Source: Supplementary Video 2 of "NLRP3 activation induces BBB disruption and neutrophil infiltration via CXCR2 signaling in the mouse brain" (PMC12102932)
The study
The authors ask how the sensor protein NLRP3 in neutrophils relates to neutrophil entry into the mouse brain and to the blood-brain barrier.

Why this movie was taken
It is one of a set comparing vessel permeability between conditions. If it is Video 2, the mouse carries a gain-of-function NLRP3 (D301N) expressed only in neutrophils (Ela-Cre) and was injected with PBS. Brain cortex vessels were imaged in the living mouse through a cranial window by two-photon microscopy, after intravenous 10 kDa Texas Red-dextran, which marks the blood plasma. No cell label is stated. Left: original red signal. Right: the same field in a rainbow intensity scale (in the frames, blue appears low and red high). Printed clock 00:00:00 to 00:29:00, read as 29 min; 30 frames, 1 min apart. Scale bar 50 µm.

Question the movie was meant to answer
Does the dextran signal inside and outside the vessels change over about 30 min, and if so where?

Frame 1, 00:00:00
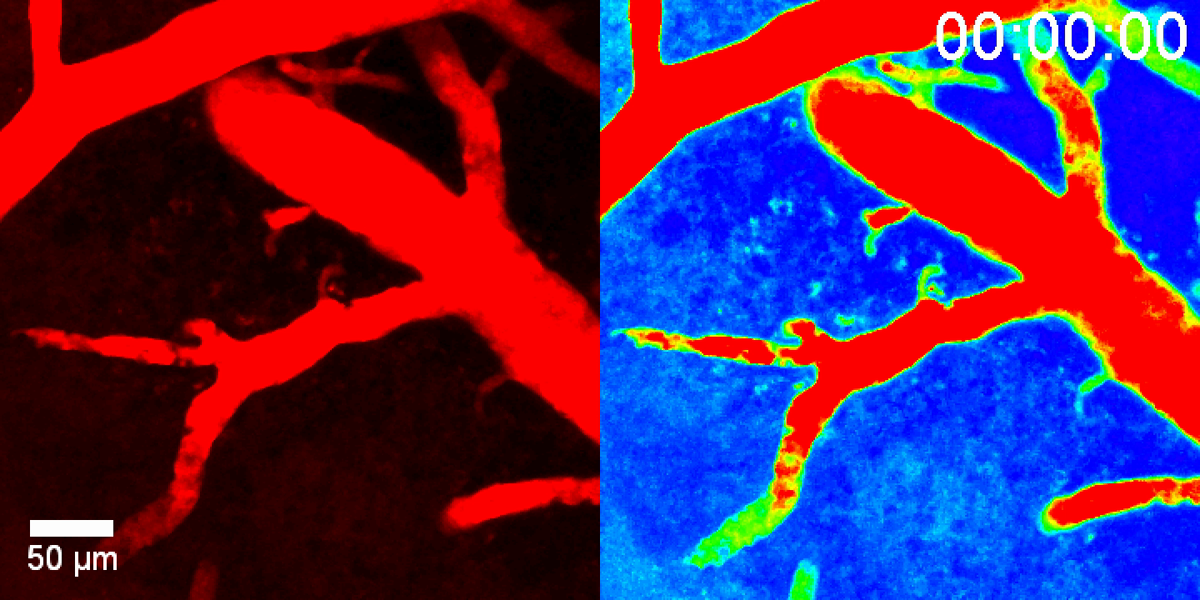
Cortical blood vessels carry plasma labelled with 10 kDa dextran past a barrier that normally keeps most of it out of the brain. Endothelial cells sealed by tight junctions, with little vesicular transport, form that barrier, supported by pericytes and astrocyte endfeet; none of these cells is labelled here. The dextran is small enough to expose modest leaks, but the kidneys also clear it quickly, so plasma signal should fall even if nothing escapes. If this is the D301N mouse, the experiment asks whether neutrophils with overactive NLRP3 loosen the barrier without LPS, perhaps through IL-1β or released proteases.

At the first time point the vessels are filled and no strong leak has built up, though a single frame cannot show whether the barrier is intact. Plasma fills a trunk about 60 µm wide and its branches, while signal drops steeply at the walls to a low level in the tissue. Thinner branches look patchy, probably because unlabelled blood cells exclude dye or the vessels leave the focal plane. Faint specks between the vessels could be capillary cross-sections, cells that took up dextran, or autofluorescence. The weak, uneven tissue haze cannot yet be called leakage, since one frame gives no pre-dye baseline. The large lumens are saturated, so early plasma loss there could go unseen.

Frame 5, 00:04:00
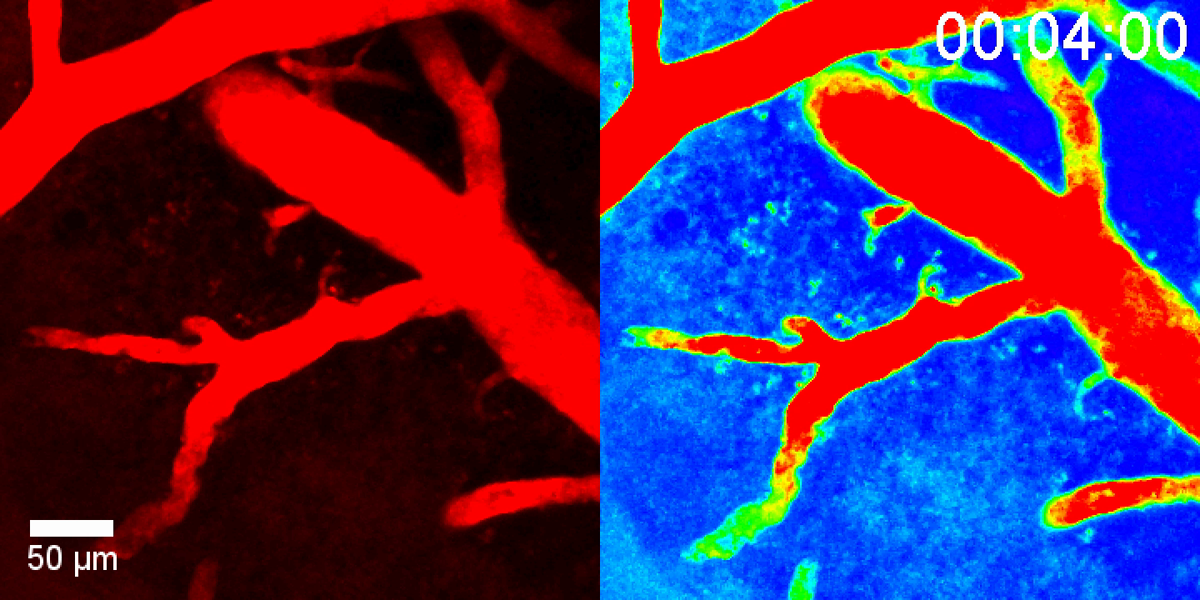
Plasma dextran probably begins to fall through renal clearance, while a faint extravascular signal begins to build. The dimmer side branch, the lower branch and the trunk's margins lose signal over the four minutes, and the lower part of the trunk drops below saturation in patches. The diffuse tissue signal moves the other way, rising by a little under a tenth across separate areas. No halo spreads from the walls, but that does not exclude leakage: with a diffusion coefficient near 5 × 10⁻⁷ cm²/s in brain [PMC5578736], 10 kDa dextran could spread tens of micrometres between frames and blur any halo. Glow from the dimming vessels would fall, not rise; a slight focal shift is still possible, since the small hooked capillary beside the trunk also changes in visibility.

The specks between the vessels become more numerous and several brighten, including those beside the small loop on the branch, while plasma dims. Steady autofluorescence alone would not explain this, so perivascular or meningeal macrophages may be taking up dextran that has escaped locally, though focus drift is not excluded. The thin left branch fills its dark gaps, consistent with moving blood cells that exclude plasma. No neutrophils are labelled, so their role cannot be judged.

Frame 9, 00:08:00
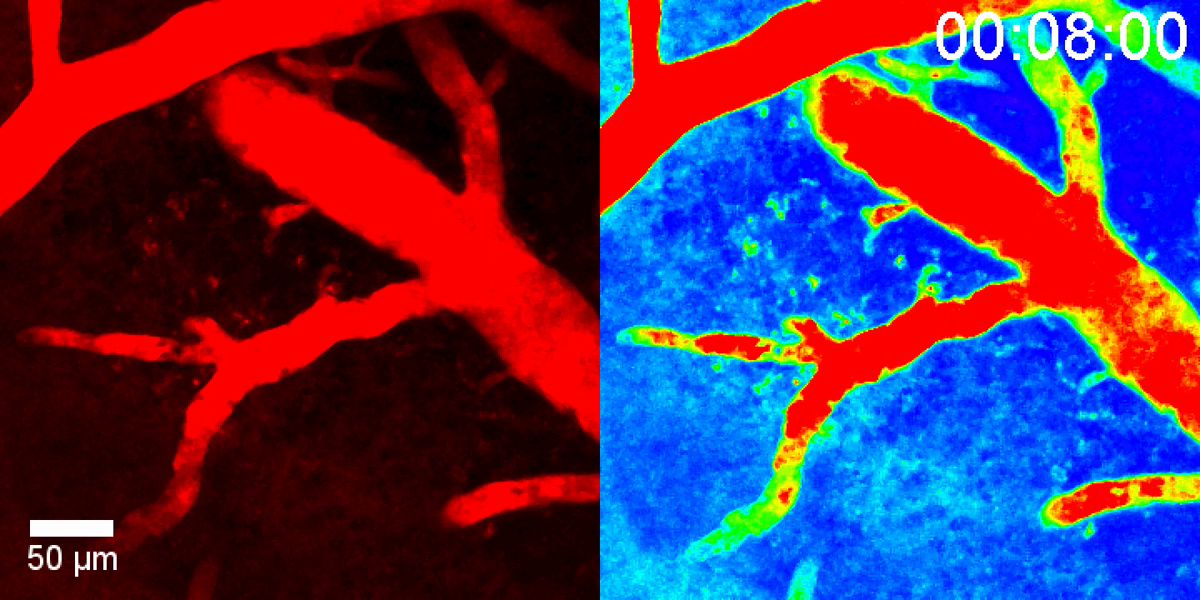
Plasma keeps losing dextran, most likely to renal clearance, while the diffuse tissue signal keeps rising, which now fits a slow leak into the extravascular space. The trunk's lower part, its side branch and the small stub beside it drop further below saturation, but the vessels keep roughly their width. The tissue haze gains about another tenth, most clearly in the tissue on the left and below the main branch, and it also rises in the darkest tissue beyond the trunk. It is patchy and not graded outward from any wall, as expected if leaked dextran spreads quickly or comes from many small vessels out of view; slow focal drift remains an alternative.

As the plasma dims, unlabelled cells in the lumen seem to become visible as shadows. Dark, cell-sized gaps appear in the lower right vessel and reopen near the fork of the thin left branch, and the main branch's edge turns scalloped. Fast red cells would normally blur, so some shadows may be slow or wall-attached leukocytes. Neutrophils would fit the study, but platelets, stacked red cells or bulging endothelial nuclei are alternatives.

The specks brighten again, including those near the fork, which supports gradual dextran uptake by perivascular or meningeal macrophages; slight focus drift still competes.

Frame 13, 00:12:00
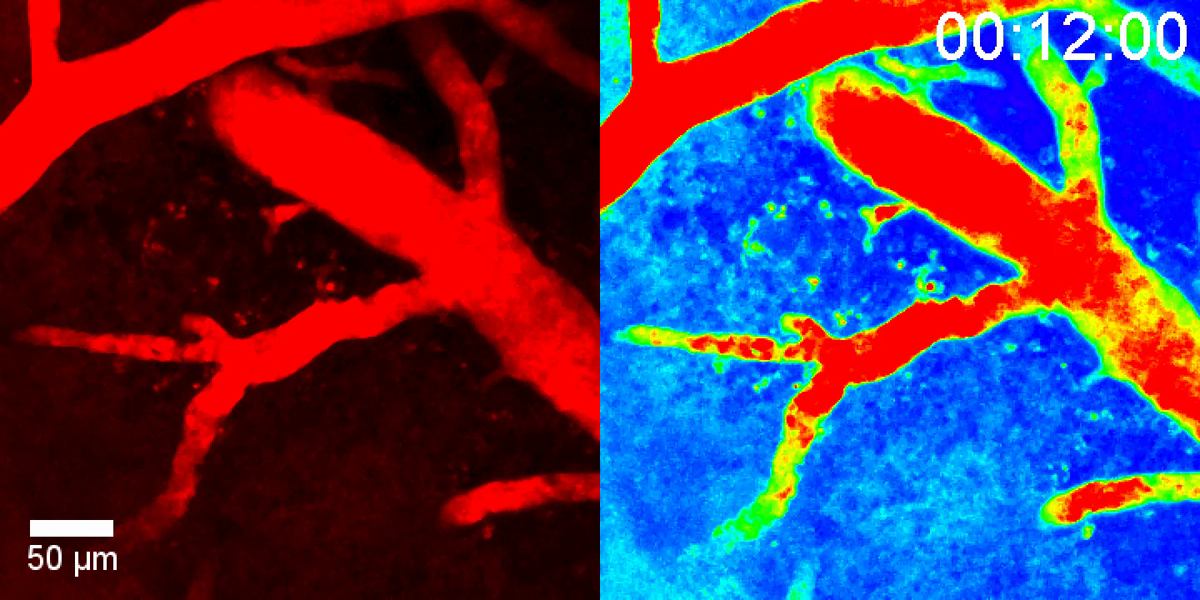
Plasma dextran keeps falling and the tissue signal keeps rising, so the two compartments now clearly move in opposite directions. The trunk's junction with its branches begins to drop below saturation in patches, and the dim rim at the trunk's blind-looking end widens. These changes fit continued renal clearance, though a small focal shift could contribute to the rim. The diffuse haze is now about 30% above its starting level, after a small step up in every tissue area; no halo forms at the walls. A slow leak explains this better than glow from the vessels, which are dimming.

Local uptake gains support at the small loop beside the main branch. One spot there brightens over the four minutes and saturates at its centre. Perivascular macrophages, or endothelial or mural cells, may be concentrating dextran in endosomes, but a slight tilt in focus could also do this. Such uptake need not mean an open barrier.

Most luminal shadows do not persist: the lower right vessel's gaps largely fill, and the thin left branch's pattern rearranges into finer beads. That weakens my earlier suggestion of wall-attached leukocytes and favours passing blood cells; firm neutrophil arrest is not shown.

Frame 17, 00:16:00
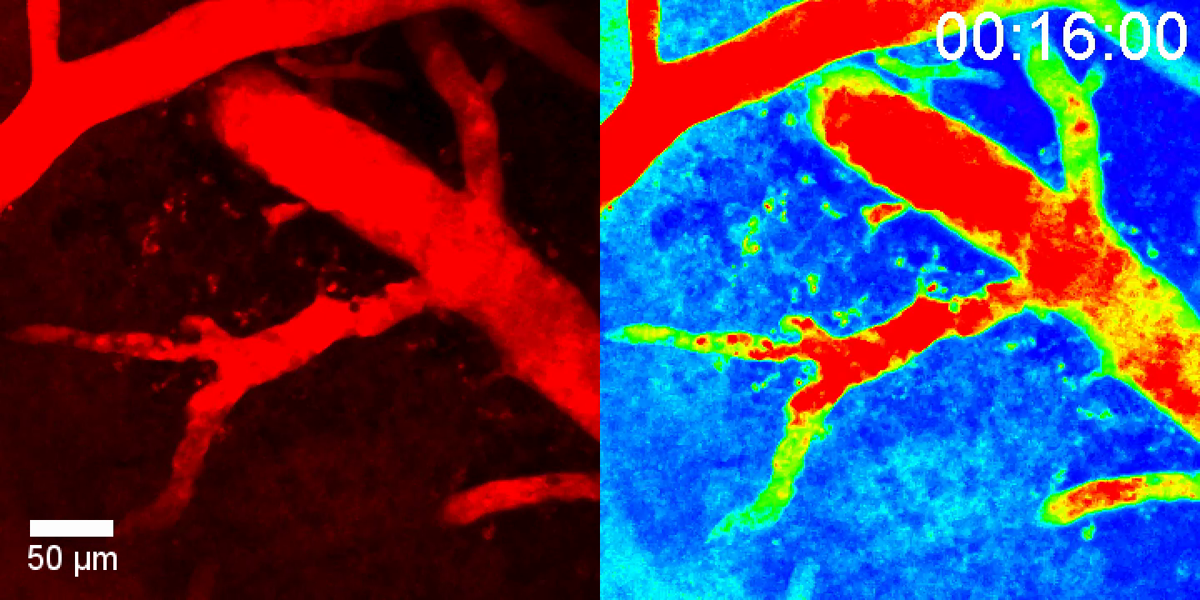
Plasma dextran keeps falling while the tissue signal goes on rising, but more slowly. The lower branch, the thin left branch and the lower part of the trunk dim further, and the main branch now drops below saturation where it joins the trunk. The haze gains only a few percent: it levels off at the lower left, but still climbs between the vessels, below the main branch and in the dark tissue beyond the trunk. A slowing leak would fit a falling plasma concentration, which drives less dextran across the wall, though four minutes cannot separate this from local variation. Renal clearance remains the likeliest cause of the plasma loss itself.

Blood cells now show more clearly in the main branch. Small notches and shadows along its lower margin change from minute to minute, then a round gap about 5–6 µm wide appears beside the small loop. Its size suits a red cell or small leukocyte slowed near the wall, but it is seen at only one time point, so arrest is unproven.

Small specks near the trunk's side stub become clearer, extending possible dextran uptake to perivascular cells there, though a focal shift could also reveal them.

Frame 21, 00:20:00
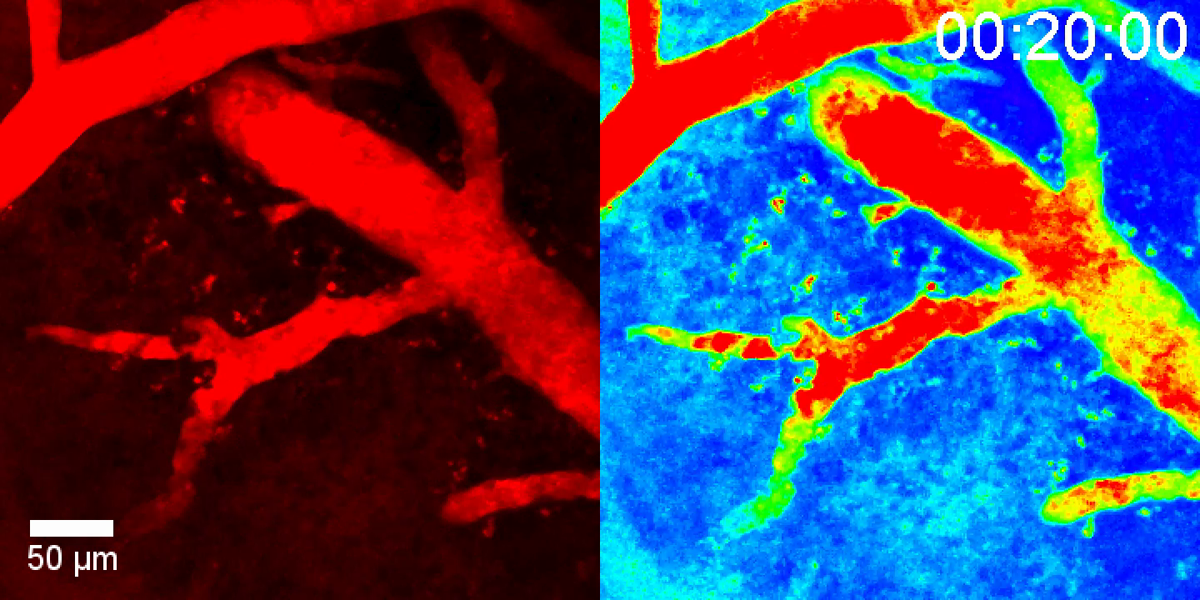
Plasma dextran keeps falling across separate vessels, while the tissue signal edges up again. The trunk's junction and lower part, its side branch and the main branch near the trunk dim further, and the large vessel along the top now drops below saturation in patches. A fall shared by separate vessels strengthens the case for systemic, mainly renal, clearance. The haze is now about 40% above its starting level, and the gain continues in the dark tissue beyond the trunk, where specks are sparse. This favours dextran spread through the extravascular space over glow from vessels or specks. The wider dim rim at the trunk's blind-looking end may partly reflect a focal shift.

The round gap beside the small loop is gone within a minute, so it was probably a passing blood cell, not a firmly arrested leukocyte. The thin left branch brightens along its middle against the general trend as its beads merge into longer plasma-filled stretches, probably because fewer blood cells occupy it.

Specks beside the loop, near the fork and between the vessels stay bright or brighten as plasma dims. This fits dextran retained in endosomes of perivascular cells, though their identity remains a guess.

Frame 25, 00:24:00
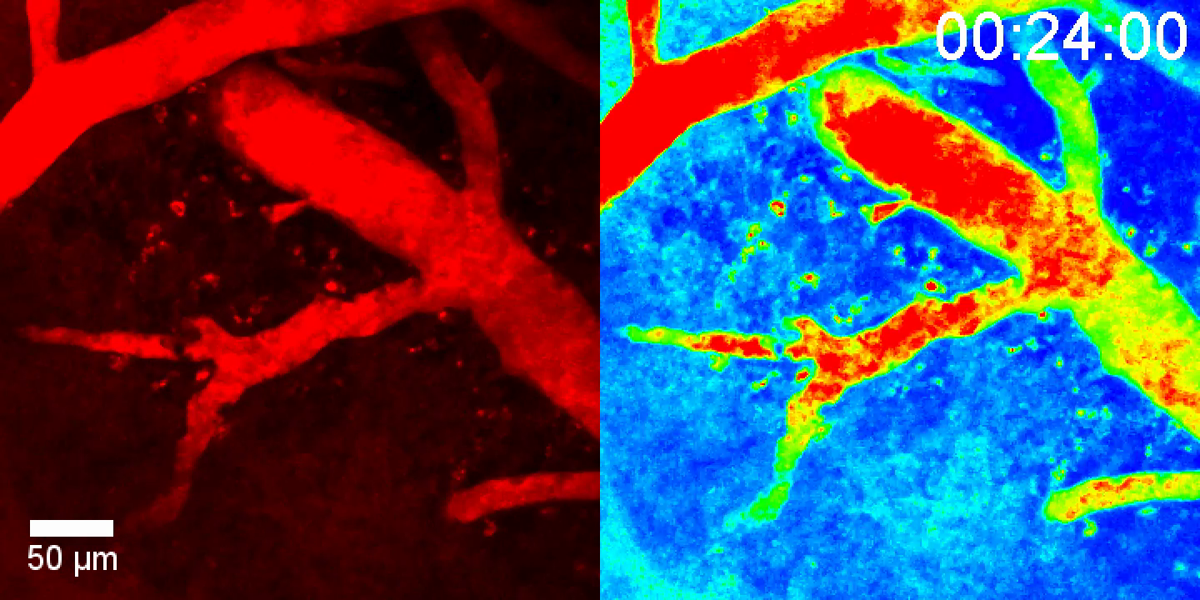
Plasma dextran keeps falling while the tissue signal rises further, continuing the pattern of a slow, diffuse leak. The main branch and its fork, among the last smaller lumens to stay saturated, now drop below saturation along much of their length, and the loss spreads in the trunk and the large top vessel. The haze gains about 6% over these four minutes and stands nearly half above its start. It is not graded outward from the walls, so the leaking vessels cannot be located; many small vessels, or rapid spread, would both look like this.

Small round gaps near the fork at 21 min do not stay in place and are probably passing blood cells. A different gap does persist: from 22 min the root of the thin left branch, where it meets the fork, stays dark over roughly 10–15 µm while plasma fills both sides. A stalled blood cell or small cell cluster could plug it, and a leukocyte is possible, but the segment may instead have dipped out of focus.

The dextran-bright specks persist beside the dimming vessels. One between the vessels looks ring-shaped in several frames, as endosomes around an unlabelled nucleus could, which modestly favours uptake by perivascular cells; a small capillary cross-section remains possible, though it should dim with the plasma.

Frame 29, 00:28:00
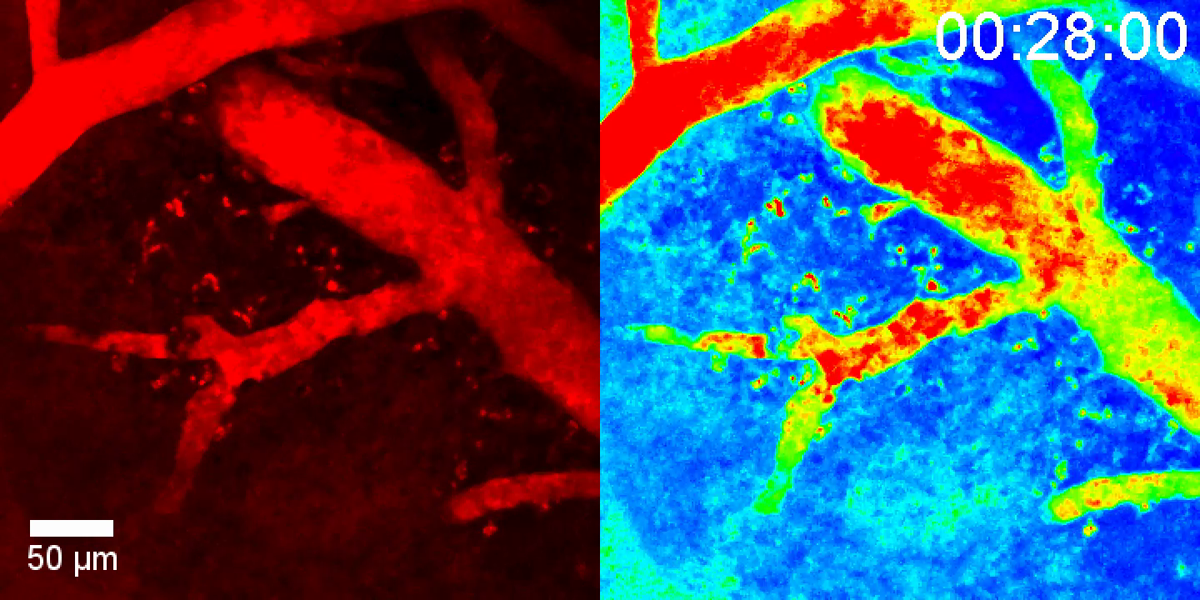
Plasma dextran keeps falling and the tissue signal keeps rising, so dextran is probably still leaking slowly out of the circulation. Saturated plasma shrinks further in the trunk and thin left branch and breaks into patches in the top vessel, while the lower right vessel dims. The haze gains about 5% more, and the lower left, nearly level since 12 min, climbs again. Photobleaching is an unlikely main cause of the plasma loss, since flow replaces plasma dye and the stationary specks, which should bleach most, brighten instead.

The dark gap at the root of the thin left branch persists through every minute of this interval. That is longer than any passing shadow, so a stalled cell is possible, but a segment out of focus is not excluded.

Perivascular cells probably keep concentrating dextran. Specks near the fork and between the vessels sharpen or brighten; one ring closes into a compact cluster and a neighbour becomes an arc. Moving endosomes or changing cell shape could do this, but so could a small focal shift.

Over 28 minutes, the movie therefore shows falling plasma signal, local retention outside the main lumens and a tissue haze about 55% above its start. That is evidence for a slow diffuse leak, but with no cell label it cannot show that neutrophil NLRP3 causes it.

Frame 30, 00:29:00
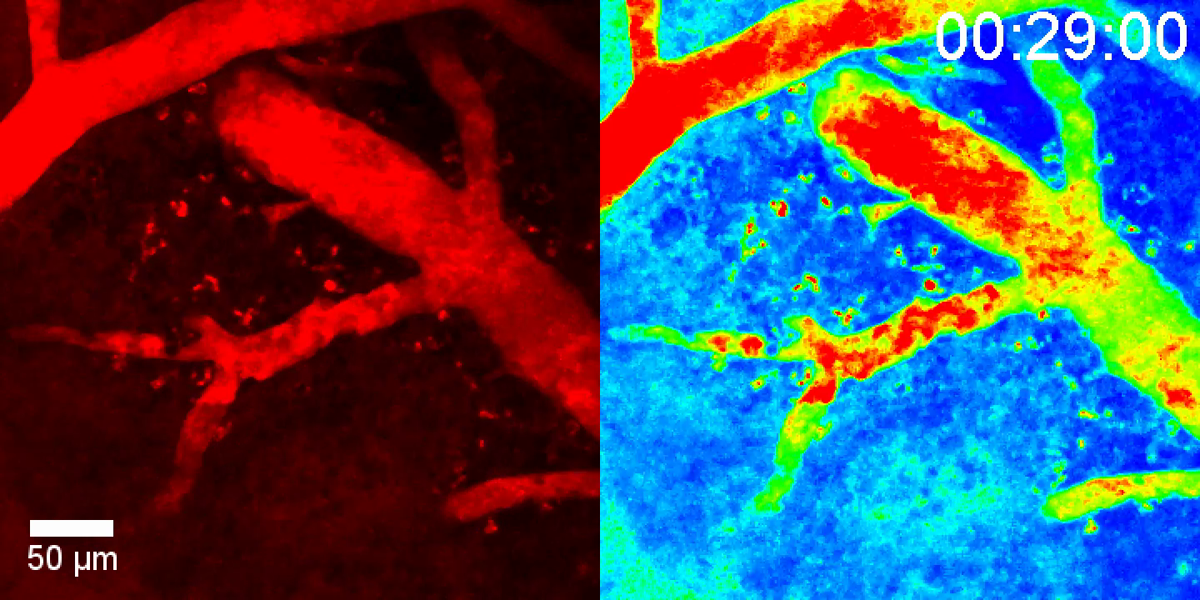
Blood cells probably redistribute within the smaller vessels during this last minute, while the tissue signal holds its raised level. The main branch breaks into plasma-bright patches separated by rounded, roughly cell-sized shadows, and the thin left branch again separates into beads. This fits slow or crowded cells excluding dextran, but one minute cannot show whether these adhere or are neutrophils. The gap at the thin left branch's root stays dark, now for eight successive time points, so it remains the best candidate for a stalled cell, with loss of focus as the main alternative. Part of the lower branch near the fork brightens locally as other lumens dim, so this step reflects local blood content or focus more than clearance.

Specks persist in place, supporting retained dextran in perivascular cells, although the small shape changes I suggested were endosome movement may also be focal. The haze hardly changes in one minute but remains more than half above its first level. A dark, round area about 15–20 µm across in the left tissue could be an unlabelled cell body. It was already present at the start, and its inside has brightened about as much as its surroundings, so dextran arriving during the movie did not create its contrast; signal from tissue above and below probably adds to both.

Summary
Cortical vessels carry 10 kDa dextran in plasma, while an unlabelled barrier, built around tightly joined endothelial cells, limits its entry into the brain. At 0 min, plasma saturates the trunk, top vessel and main branch. By 8 min, the side branch and lower trunk dim; by 16–24 min, the loss reaches the main branch, trunk junction and top vessel. Where the lumen is not saturated at the start, signal falls by about 45% in 29 min. Renal clearance probably explains most of this, although focal drift may help hide the small vessel below the lower branch.

Outside the vessels the signal rises throughout. The diffuse tissue haze climbs almost steadily, to more than half above its starting level, without halos. Dextran-bright spots also brighten from the start, and faster after about 16 min, probably through uptake by perivascular or meningeal cells. Most shadows in the lumens come and go like passing blood cells, but a gap at the root of the thin left branch stays dark from 22 to 29 min.

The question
Yes, dextran signal changes in both places, and in opposite directions. Inside, it falls in the trunk, its branches and eventually the top vessel; early saturation hides the full loss. Outside, it rises both in discrete spots and as haze: on the left, below the main branch, between the vessels and even in the dark tissue beyond the trunk, where it more than doubles from a very low level. Dimming vessels cannot supply that signal as glow, and the unequal gain between areas argues against a simple shift in detector baseline, so a slow, diffuse leak is the best reading. The missing halo is weak evidence against it, because 10 kDa dextran diffuses through brain at about 5 × 10⁻⁷ cm²/s [PMC5578736], tens of micrometres per minute. In the study's PBS control recording, tissue between the vessels stays flat while plasma dims; a mutant given DMSO shows a strong tissue rise. However, the CXCR2-antagonist recording also rises, and each movie shows a different field and depth with its own display. This movie supports leakage but cannot itself link it to neutrophil NLRP3.

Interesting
1. Extravascular spots accumulate while plasma dims: nearly all those that persist brighten, about fourfold in local contrast on average. Mammalian perivascular macrophages are described as scavengers of extracellular macromolecules [PMC5423774] and may be concentrating leaked dextran in endosomes. I am fairly sure of the accumulation, but not of the cell type. CD206 labelling, z-stacks and macrophage depletion would test this.

2. The haze rises by a similar amount near to and farther from the visible walls. This may mean that many small vessels leak, or that dextran spreads faster than one frame per minute can show. My confidence in the rise is high, in a leak as its cause moderate, because slow axial drift could contribute. Pre-dye baselines, z-stacks, faster imaging and a 70 kDa dextran comparison would test it.

3. The root of the thin left branch loses its plasma signal over roughly 10–15 µm for at least eight successive minutes. A stalled leukocyte or packed red cells could plug it, which would fit the study's interest in neutrophils, but the segment may have left the focal plane. My confidence in a stall is low. A Ly6G label with line scans or z-stacks would decide.

